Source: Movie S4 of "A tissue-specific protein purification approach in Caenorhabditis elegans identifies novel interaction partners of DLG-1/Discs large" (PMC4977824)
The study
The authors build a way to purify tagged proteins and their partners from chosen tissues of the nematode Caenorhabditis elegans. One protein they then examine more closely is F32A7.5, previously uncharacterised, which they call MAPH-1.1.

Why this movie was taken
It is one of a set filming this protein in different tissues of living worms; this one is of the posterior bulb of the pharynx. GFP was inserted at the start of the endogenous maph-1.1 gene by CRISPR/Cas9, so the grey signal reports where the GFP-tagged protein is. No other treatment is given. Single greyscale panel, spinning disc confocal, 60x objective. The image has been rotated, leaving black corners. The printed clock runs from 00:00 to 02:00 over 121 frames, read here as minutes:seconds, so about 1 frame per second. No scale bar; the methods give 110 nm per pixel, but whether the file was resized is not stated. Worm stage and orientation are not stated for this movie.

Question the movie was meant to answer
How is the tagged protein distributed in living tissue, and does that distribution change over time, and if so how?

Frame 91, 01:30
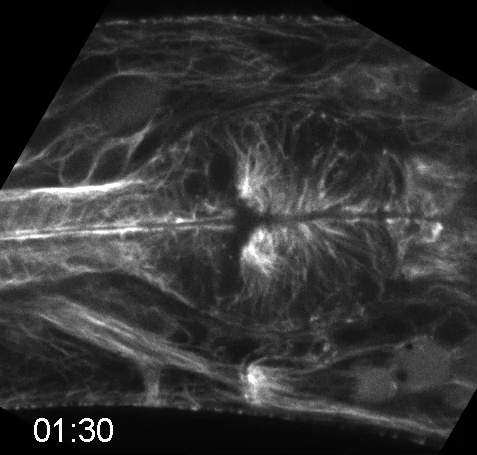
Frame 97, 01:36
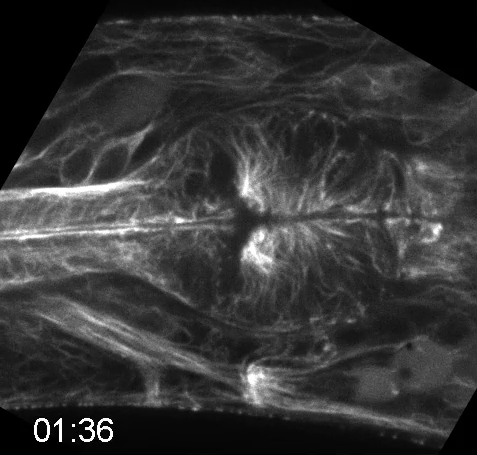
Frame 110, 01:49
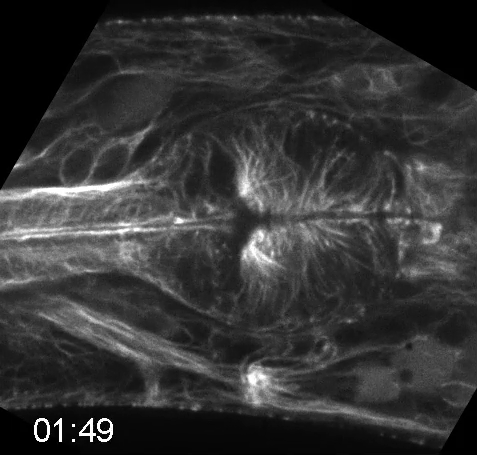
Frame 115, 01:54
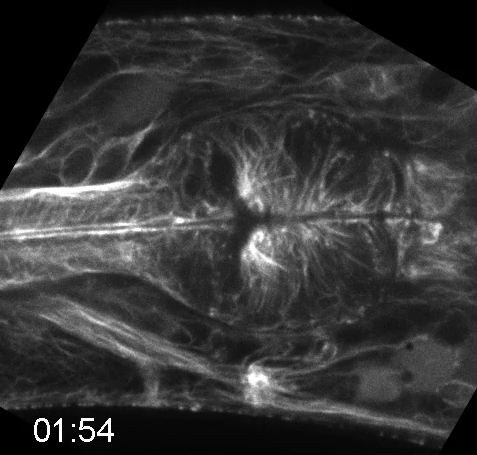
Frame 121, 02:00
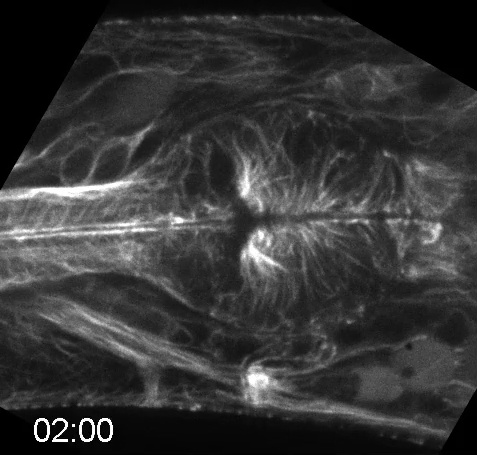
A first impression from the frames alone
A persistent straight MAPH-1.1 spike consolidates from a splayed array, brightening more than it lengthens. Seen: around frames 97-103 the array edge is a broad oblique band. By about 110 one strand stands out, by 114-117 it is thin and straight, and by 121 it is brighter, broader at the base and has prongs beside it. Earlier strands in this array lasted only seconds, and this one lasts to the end of the movie. Notes measured only about half a micrometre of bright-end gain between 01:36 and 01:49, and about as much again by 02:00, if the pixel size is retained. Inference: filaments bundle or zipper, or MAPH-1.1 loads onto an existing bundle, so the dominant process may be recruitment or coalescence and not tip growth. A cooperative bundler or stabiliser could make such a change from transient to lasting. A fibre tilting into focus remains a serious alternative.

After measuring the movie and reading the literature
One microtubule-like strand brightens near an older one
In the rear bulb of one worm's throat, one bright strand of a microtubule-binding protein stands out in the last 15 to 20 seconds of the film; its inner part lay there all along, its outer part comes and goes, and the cause cannot be read from one plane and one colour.

The tests that would settle the cause, co-imaged tubulin or EBP-2 and a z-stack, cannot be run on this film. What follows concerns one strand in one worm.

The posterior bulb carries two dense fans of MAPH-1.1 signal flanking the lumen beside the grinder. In the lower fan a straight strand about 35° below horizontal stands out from about frame 106 to 121. Its core rises from about 124 to 178 grey levels and its integrated excess about three-fold. At a low threshold the tip is near 42 px soon after frame 106 and stays there apart from a dip; at a high threshold the bright end moves out about 14 px, roughly 1.5 µm if the pixel size holds.

The strand is part old and part new. Near the base a ridge is detected in 121 of 121 frames, without angular jumps, and had an earlier bright spell. Further out it was detected in 68 of 96 earlier frames, was missing at frames 47-73, and again just before the event. A second outer ridge near 60° is present in 121 of 121 frames, so earlier strands were not all brief. 'Persistent' means about 15 s before the film ends.

Several causes remain open. Merging of neighbours is weakened because adjacent outer sectors lose little, but the inner 60° ridge fades just as the spike rises and the innermost ring loses signal, so in-plane redistribution is not excluded. Local tilt is also open. A strand across the lumen rises in the same seconds, but the link is only a shared trend: the detrended correlation is -0.03. Passive muscle and a vacuole are stable in the window, the bulb shows no unusual balance of brightening and dimming, and the strand does not sharpen, all against whole-field refocus but not against a local tilt.

Brightening and dimming of line-like structures is common: 4 of 4 other movies scanned, and 23 rises and 29 falls in this one. The paper already calls the arrays highly dynamic, with 6 s FRAP recovery, though no pharyngeal event is plotted in Fig. 7 or Fig. S6. The nearest paper, with the same tagged protein, says new microtubules largely grow along existing bundles in epidermis. Ordinary bundle turnover is therefore the best reading, at about 48%, with local tilt about 30%. What is left as new is one unreplicated example in pharynx; a cooperative switch to a lasting bundle has no positive evidence.

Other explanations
1. Local tilt or shift of a bundle into focus, about 30%. For: another straight strand across the lumen also rises (contrast +19 against +65), and a rise of >=20 was met by only 5 of 400 random lines; dorsal ganglion and cuticle keep changing; strands appearing distally is what tilt would give. Against: the shared rise (raw r 0.90-0.93) is only a common trend: detrended r = -0.03, frame-to-frame r = -0.05, and the upper strand was picked after the fact; vacuole stable over frames 97-115; oblique muscle correlation 0.97; no sharpening; bulb-wide brightening and dimming pixels in the window (500 against 427) are like earlier windows. 
2. In-plane zippering, coalescence or outward redistribution, about 14%. For: two prongs at 97-103 become one; the inner 55-70° ridge drops below 10 at frames 106-118, exactly as the spike rises; the 16-24 px ring loses 3026 while 24-36 px gains 6975. Against: adjacent sectors at 24-36 px change -9 and -186 against +3250 in the spike sector. 
3. MAPH-1.1 loading on a fixed number of filaments, about 6%: possible given fast exchange, untested. 
4. Display, bleaching, drift, duplicate frames, about 2%: global mean flat at 64-65.

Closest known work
Nearest: PMC7755398 (opened by keyword passages): the same tagged MAPH-1.1 with EBP-2; Video 3 legend, 'New microtubules largely grow along existing bundles'. Same reporter and probably same process; differs in tissue (epidermis), and no bundle brightening is measured in the passages read. Left as new: one unreplicated example in pharyngeal bulb. 
PMC4977824, source (opened): dynamic arrays, no pharyngeal event. 
PMC3578873 (opened in passages): MAP65 cross-links prolong growth of bundled microtubules in vitro; different protein. 
PMC6533735 (opened in passages): microtubules pivot and align into a bundle in yeast; motor-driven spindle. 
PMC4608005 (abstract only): non-centrosomal arrays in several worm tissues. Two searches found no direct report on pharyngeal muscle microtubule dynamics, which is not proof of absence.

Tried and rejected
Shared rise with the upper strand as evidence for tilt: withdrawn as strong evidence, detrended r -0.03. 'Whole strand pre-existed': narrowed to the inner 16-28 px after the outer part proved intermittent. 'Signal must come from outside the plane': withdrawn; the 14-50 px sector total rises 7414 on about 191,000 (about 4%, frame noise about 3056), and the 24-36 px total was higher at the start of the film (74,607) than at the end (69,772), so in-plane redistribution is open. Fixed-line kymographs uninformative near the saturated base. Upper-array angular tracking dominated by the dense array. First vacuole proxy failed; redone, it detects the frame 61-67 change. Whole-field refocus and drift rejected as sole cause. Seam movie counts inflated by motion.

